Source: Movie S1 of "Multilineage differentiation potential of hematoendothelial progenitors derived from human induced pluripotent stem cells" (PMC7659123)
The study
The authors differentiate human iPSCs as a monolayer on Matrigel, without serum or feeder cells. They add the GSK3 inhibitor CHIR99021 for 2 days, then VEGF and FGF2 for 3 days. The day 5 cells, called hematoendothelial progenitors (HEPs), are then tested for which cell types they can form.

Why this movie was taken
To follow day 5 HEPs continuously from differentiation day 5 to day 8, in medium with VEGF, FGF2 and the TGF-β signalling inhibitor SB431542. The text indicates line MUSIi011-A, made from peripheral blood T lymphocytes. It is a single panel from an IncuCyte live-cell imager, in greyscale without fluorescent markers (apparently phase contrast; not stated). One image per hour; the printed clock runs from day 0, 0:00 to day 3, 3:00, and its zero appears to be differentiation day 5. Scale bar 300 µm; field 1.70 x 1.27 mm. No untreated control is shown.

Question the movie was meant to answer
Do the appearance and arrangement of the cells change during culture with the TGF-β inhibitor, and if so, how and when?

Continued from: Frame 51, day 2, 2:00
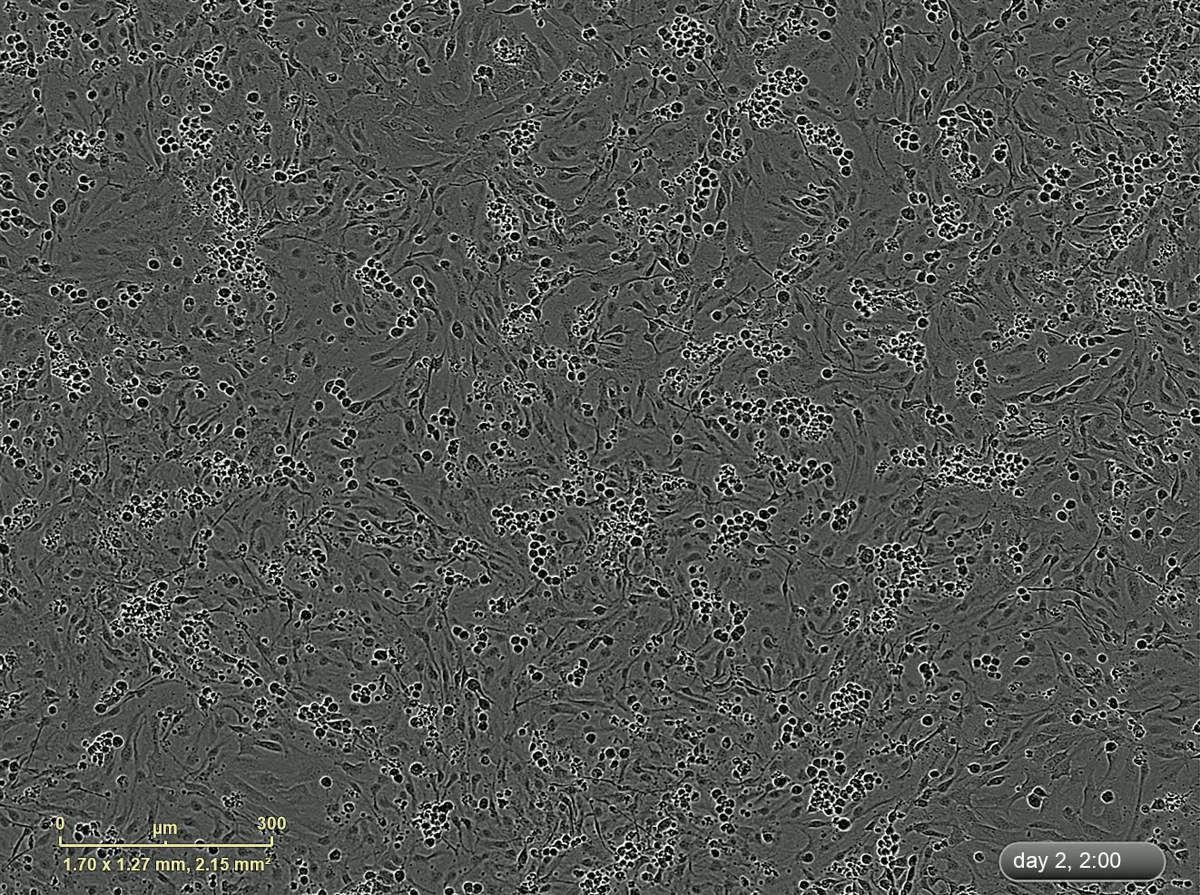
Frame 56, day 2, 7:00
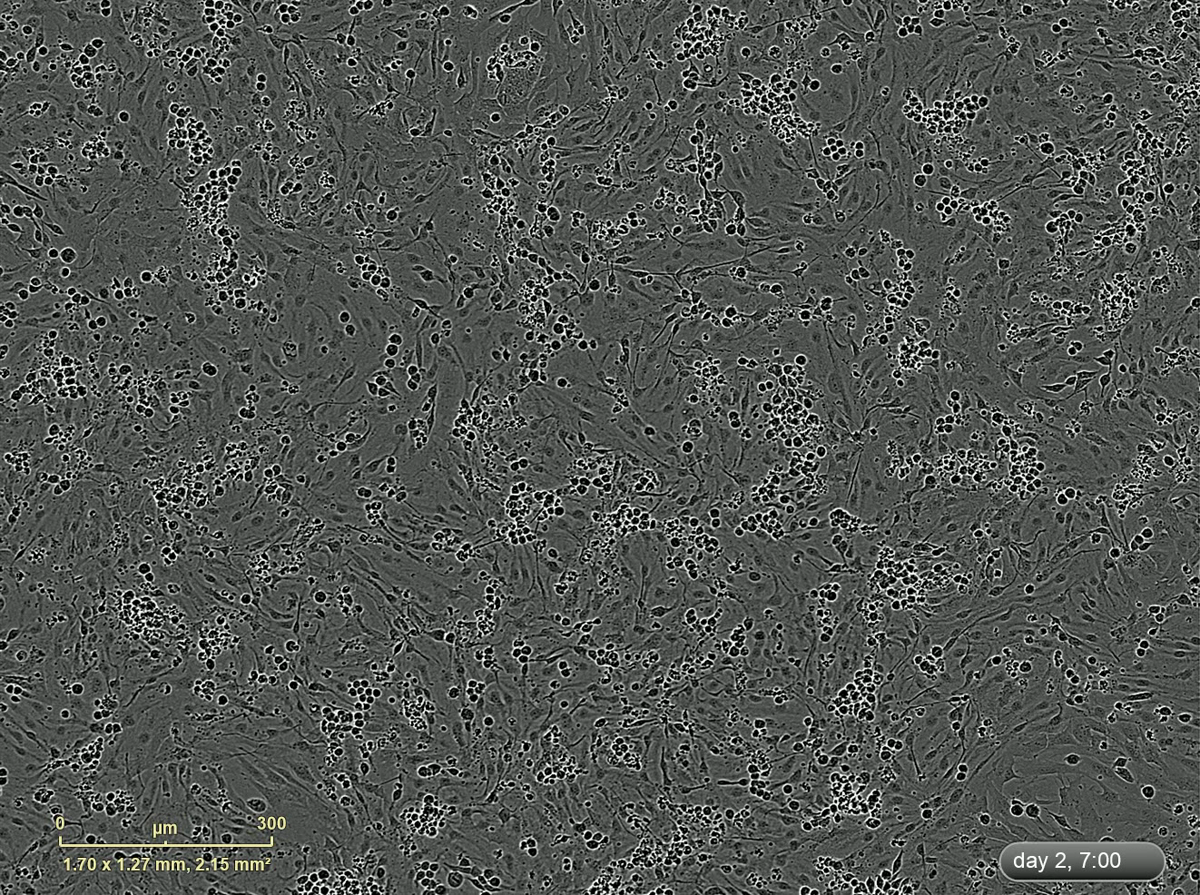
The round cells are pooling into larger patches while their overall number climbs slowly, probably by a tenth to a fifth over these five hours. The broad group right of the culture's centre packs together over two to three hours, then stretches from a roughly crosswise band into a lengthwise one. Beside it, two smaller groups draw into one compact cluster and partly loosen again into a chain. Gathering without lasting cohesion suggests weak adhesion between cells carried by, or crawling over, a moving layer; the pattern itself needs only movement, while the added cells must come from division or from the attached layer.

The attached layer probably helps shape these patches. The strand edging the flat-cell patch persists, with elongated cells lining up along the border among the round ones, while the flat cells inside stay largely uncovered. That supports a lasting difference in adhesion between the two surfaces, though not its molecular cause.

Granular masses remain among smooth cells, so death probably continues without visibly taking over. Spindles and flat cells still coexist, with no new step toward a uniform endothelial-like sheet.

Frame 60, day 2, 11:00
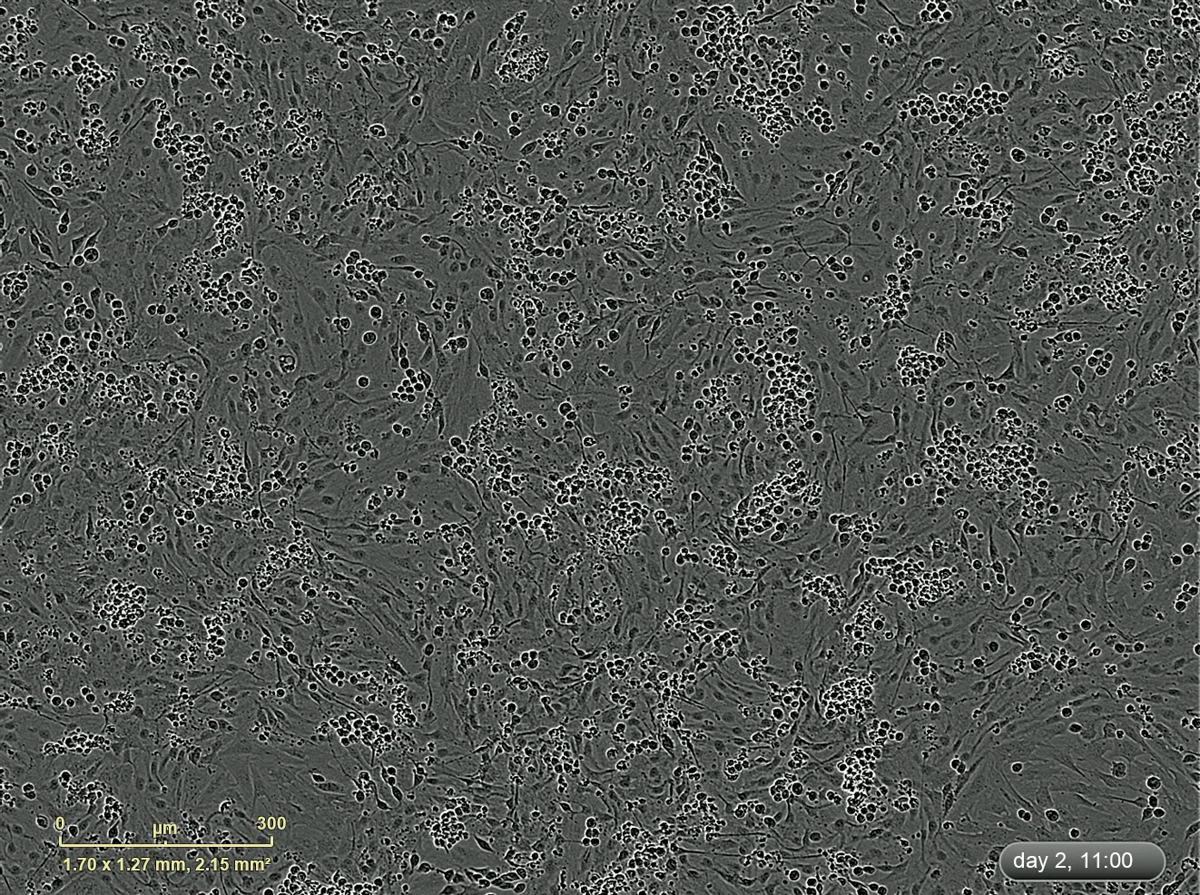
The round cells keep condensing into denser, sharper-edged groups without a clear rise in number. The lengthwise band right of the culture's centre separates over about two hours into two compact clusters that then persist, so local cohesion seems to win over the weak link between them.

Above it, a loose chain packs within an hour, draws out, then thickens into a wedge beside a patch of flat cells. Its narrow end contains tapered, bright cells grading into round ones. These suggest that some group members are still anchored and are either rounding up or re-spreading; hourly images cannot give the direction. My picture of two distinct layers was therefore too sharp. The wedge's straight edge against nearly bare flat cells again fits an adhesion boundary, though aligned spindles could also confine it.

Knobbly material gathers next to the wedge, so death probably continues alongside smooth, intact-looking cells. The attached layer remains mixed, with no new step toward a uniform endothelial-like sheet.

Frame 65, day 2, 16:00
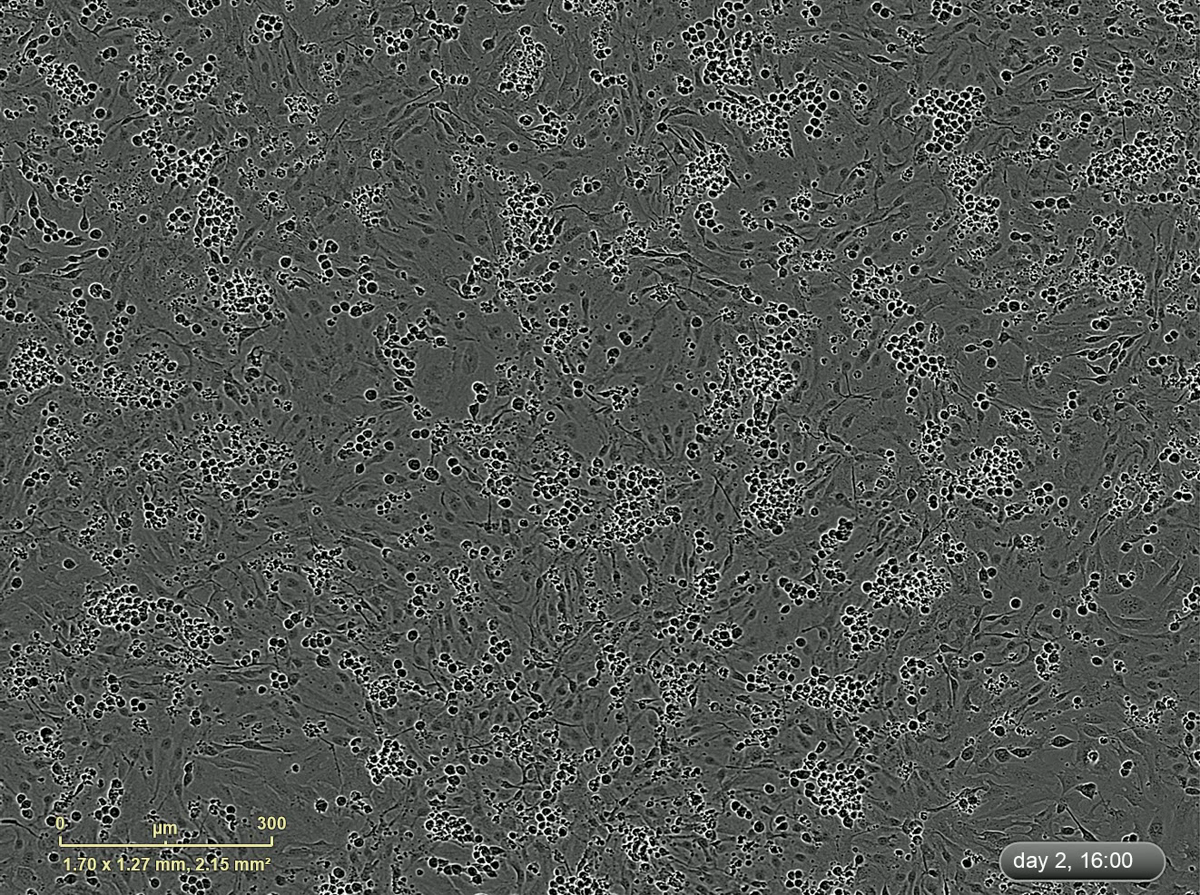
Round cells keep packing into compact groups, and their overall number rises by roughly a tenth to a fifth over these five hours. Near the top right, a loose chain gathers into a dense cluster within about two hours and persists. The two clusters right of the culture's centre also persist, yet round cells bridge the gap between them again, so their separation was incomplete. Toward the bottom right, another pair fuses through a narrow bridge and then partly redivides, which again fits weak adhesion on a moving layer.

On the flat patch at the bottom right, the scattered smooth round cells of the first hours give way to oval and tapered cells, some with short processes. At 14:00 two similar cells lie face to face, as fresh daughters would. Flat cells that rounded for mitosis and are now re-spreading therefore explain at least part of this change. Re-attachment of loose cells or new arrivals remain possible. Few round cells collect here compared with the rest of the culture. Knobbly bodies show that death probably continues, and the attached layer remains mixed.

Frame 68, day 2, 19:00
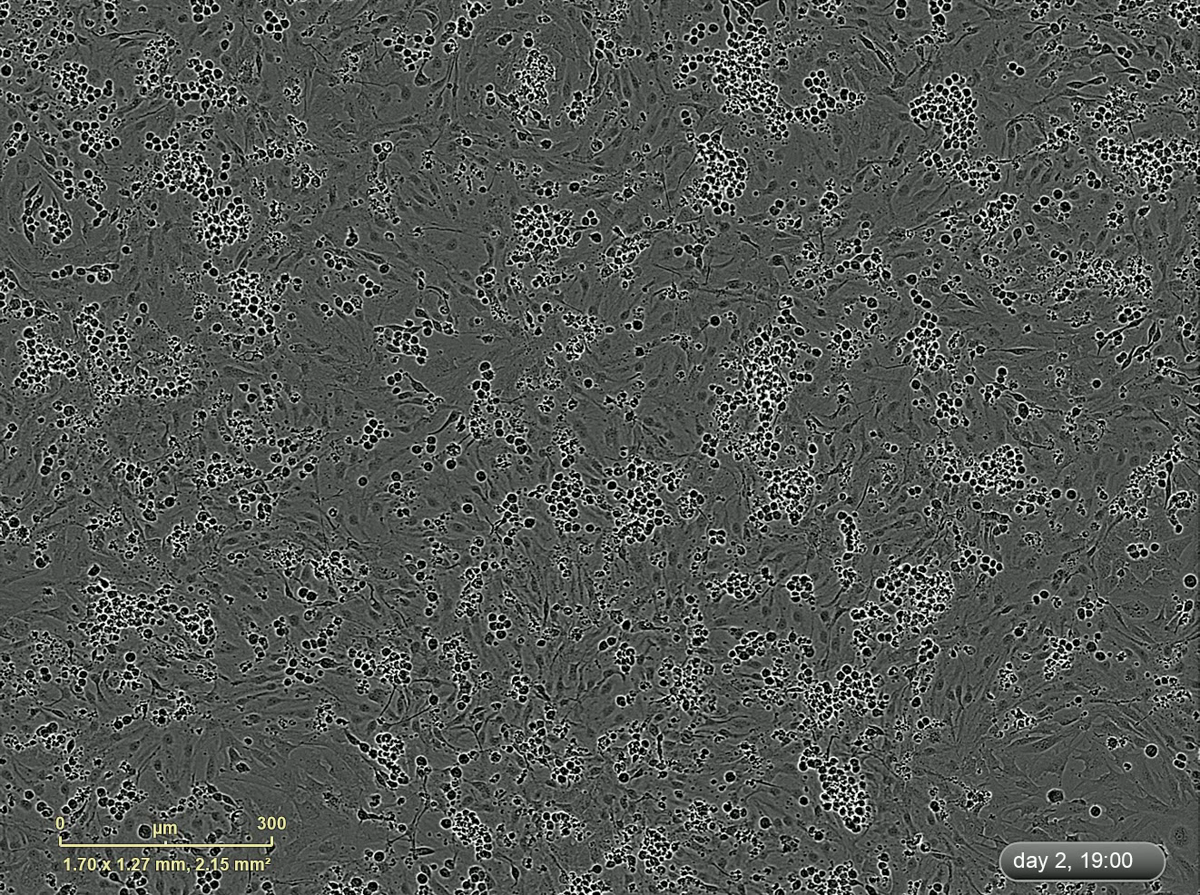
Round cells keep condensing locally, with no clear rise in their number over these three hours. Above the culture's centre, a loose strand rounds up into a compact cluster between about 17:00 and 18:00. Beside it, the wedge-side cluster gathers in a small neighbouring group, draws out, then packs into a crescent by 19:00. Both look like existing cells regrouping through weak mutual adhesion, too fast for division to be the main source.

A bundle of thick, bright spindles below that crescent thins out within an hour, and by 19:00 mostly dim, flat cells lie there. Some spindles have probably relaxed and spread, so the spindle and flat forms may be partly interchangeable states rather than fixed lineages; departure from the spot could look the same. On the flat patch at the bottom right, most tapered cells also disappear. At 18:00 two similar cells there lie side by side like new daughters, and by 19:00 faint flat cells and a few smooth round ones, some large, remain. Rounding for division and re-spreading afterwards probably explain part of this turnover, alongside any loose cells that attach or leave.

Knobbly, granular material persists, and the attached layer remains mixed.

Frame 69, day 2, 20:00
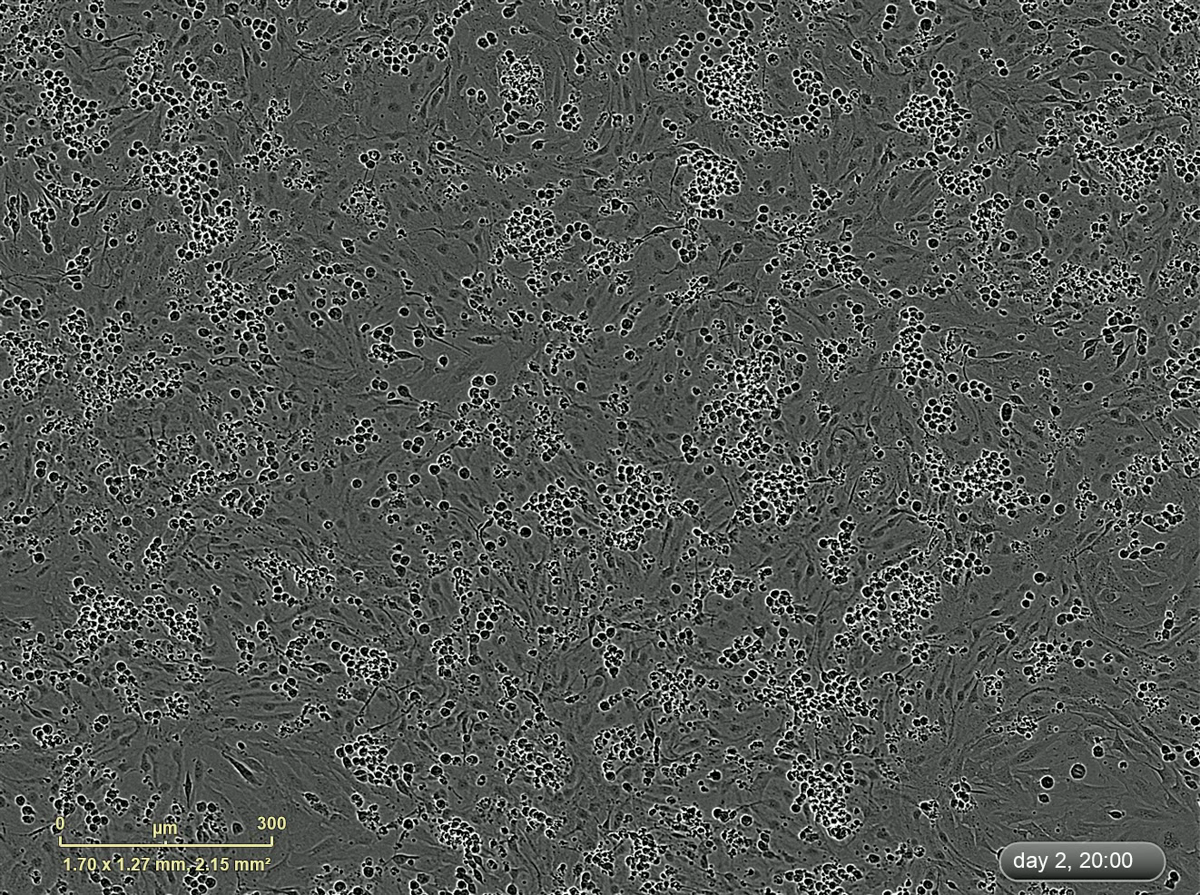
Round cells keep regrouping on an hourly scale without a clear rise in number. In the right half of the culture, a loose group of roughly ten smooth cells tightens into a rosette. Beside it, a chain stays packed as a column, and round cells now string out from its lower end. Near the top right, the compact cluster loosens while the chain below it bunches up. Opposite changes in adjacent groups within one hour fit weak adhesion on a moving layer, rather than a culture-wide contraction.

The attached layer is still dividing. On the flat patch at the bottom right, one large round cell, over 20 µm across, now holds two parallel dark bars, the pattern expected of separating chromosome sets in anaphase. Most single round cells elsewhere are nearer 14 µm, so they are not simply flat cells rounded for mitosis.

Close to the right edge, thin bright spindles give way to shorter, thicker, tapered cells beside a small knot of round ones. This looks like anchored cells retracting, the opposite of the relaxation I proposed for the spindles below the crescent, though replacement by arriving cells remains possible. Granular masses persist among smooth cells, and the attached layer remains mixed.

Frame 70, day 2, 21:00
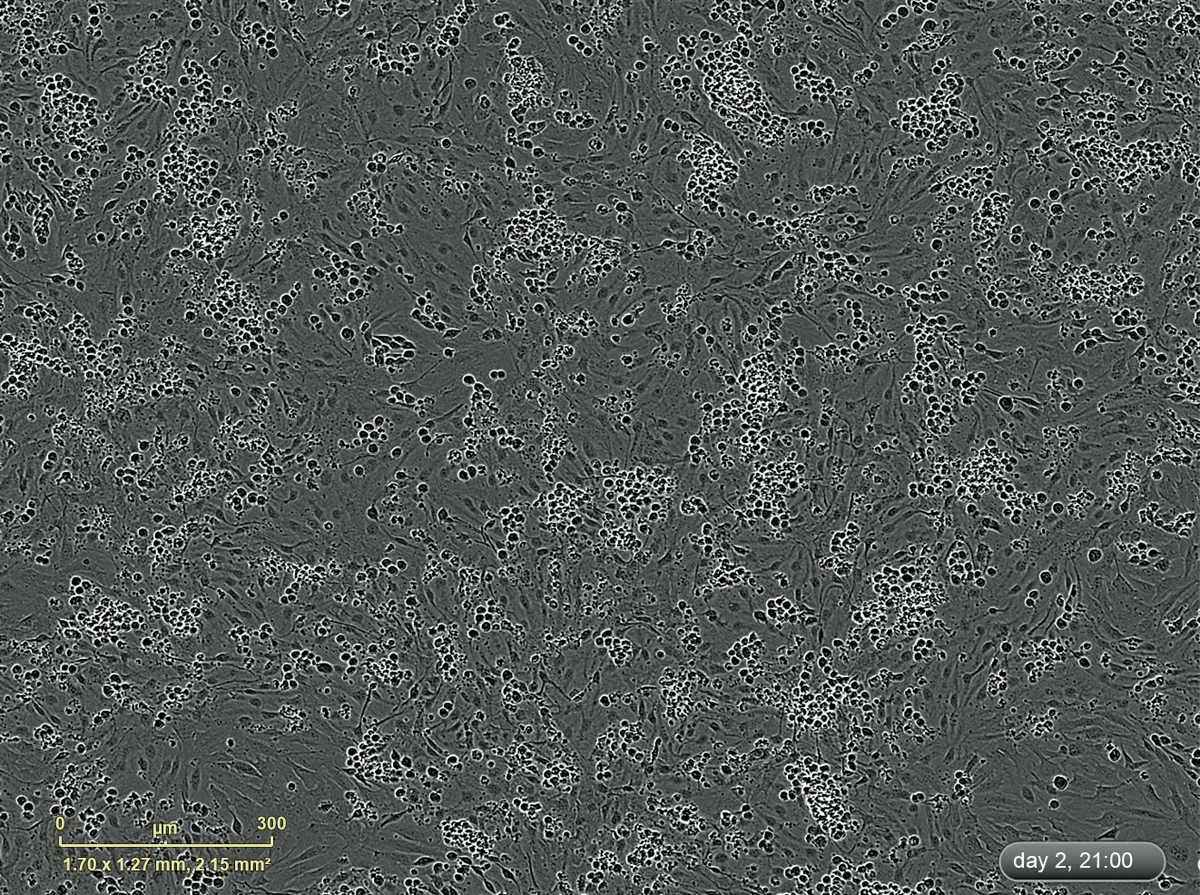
Round cells pack more tightly over this hour without a clear rise in number, so existing cells are probably regrouping through weak mutual adhesion. Right of the culture's centre, the upper loose group draws into a dense lengthwise cluster, and left of it a ragged group becomes a compact block. The rosette beside the column does not last: its cells appear to join the column's lower part, while the cells strung from that end bunch into a small neighbouring group. Its tight form was therefore temporary.

Left of centre, a knot of round cells with a tapered cell at its edge gives way to a bright bundle of oval, tapered cells lying side by side. The simplest reading is that round cells have elongated, perhaps by gripping the layer below, rather than that anchored spindles have shortened; neighbouring spindles moving in could contribute. On the flat patch at the bottom right, a few tapered cells with processes reappear beside a large round cell. Cells re-spreading after division could explain them, as could reversible attachment. Granular masses persist, and the attached layer remains mixed.

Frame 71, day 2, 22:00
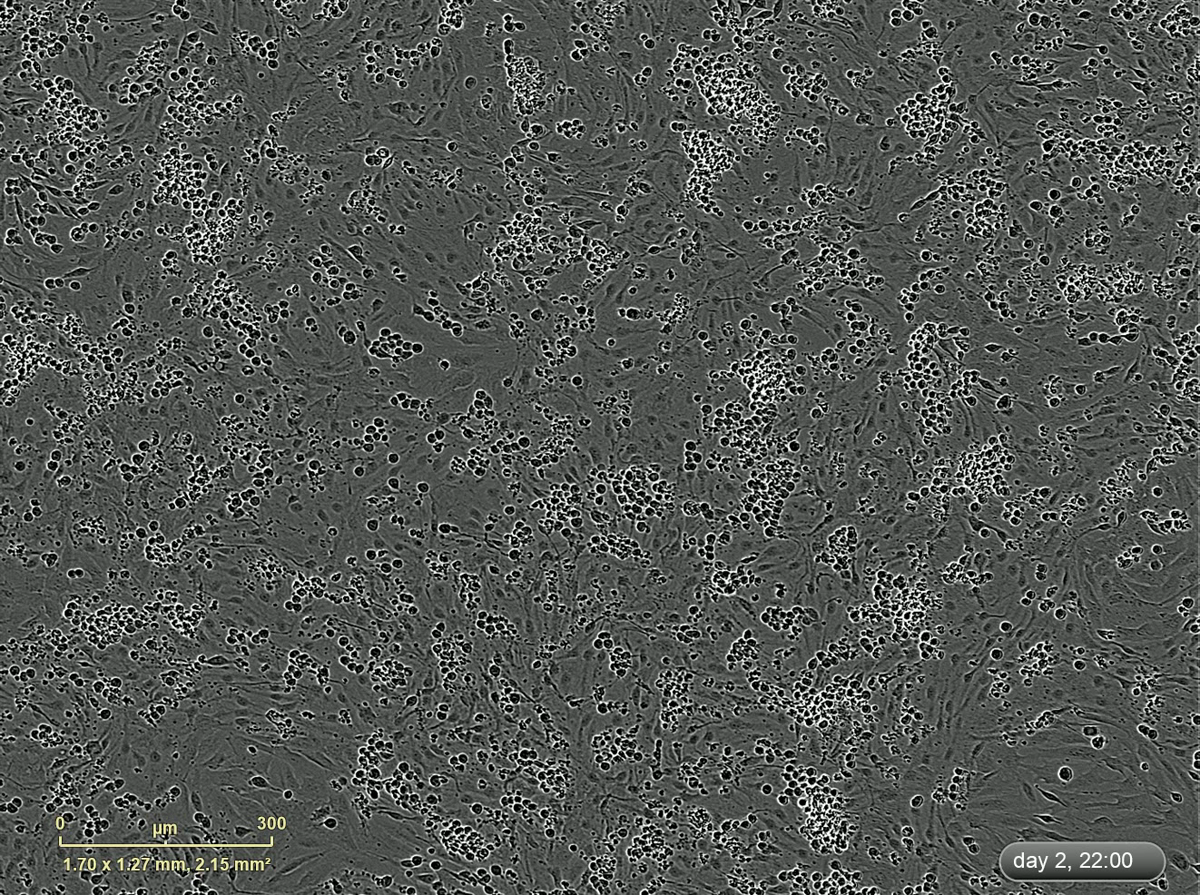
The tapered bundle left of centre has rounded up again: a knot of about a dozen mostly round cells now lies there, with a few pointed cells along one edge. The same site held a round-cell knot two hours ago, so the group has apparently gone from round to tapered and back. These look like loosely attached cells that stretch when they grip the layer below and round up when they let go, perhaps as actomyosin tension outlasts new integrin contacts. The change is therefore weak evidence that attached cells are a source of new round cells. Neighbours moving in remain possible, and rounding alone does not separate detachment, death or haematopoietic release.

Elsewhere the round cells keep regrouping without a clear rise in number. The compact block near the centre divides: its lower, more granular part separates as a short band, while the remainder rounds into a tighter cluster, so its cohesion was partial. The cluster above centre loosens, while a broad group at the far right and the one near the top right pack together, again pointing to local adhesion and movement. Granular material persists, and the attached layer remains mixed.

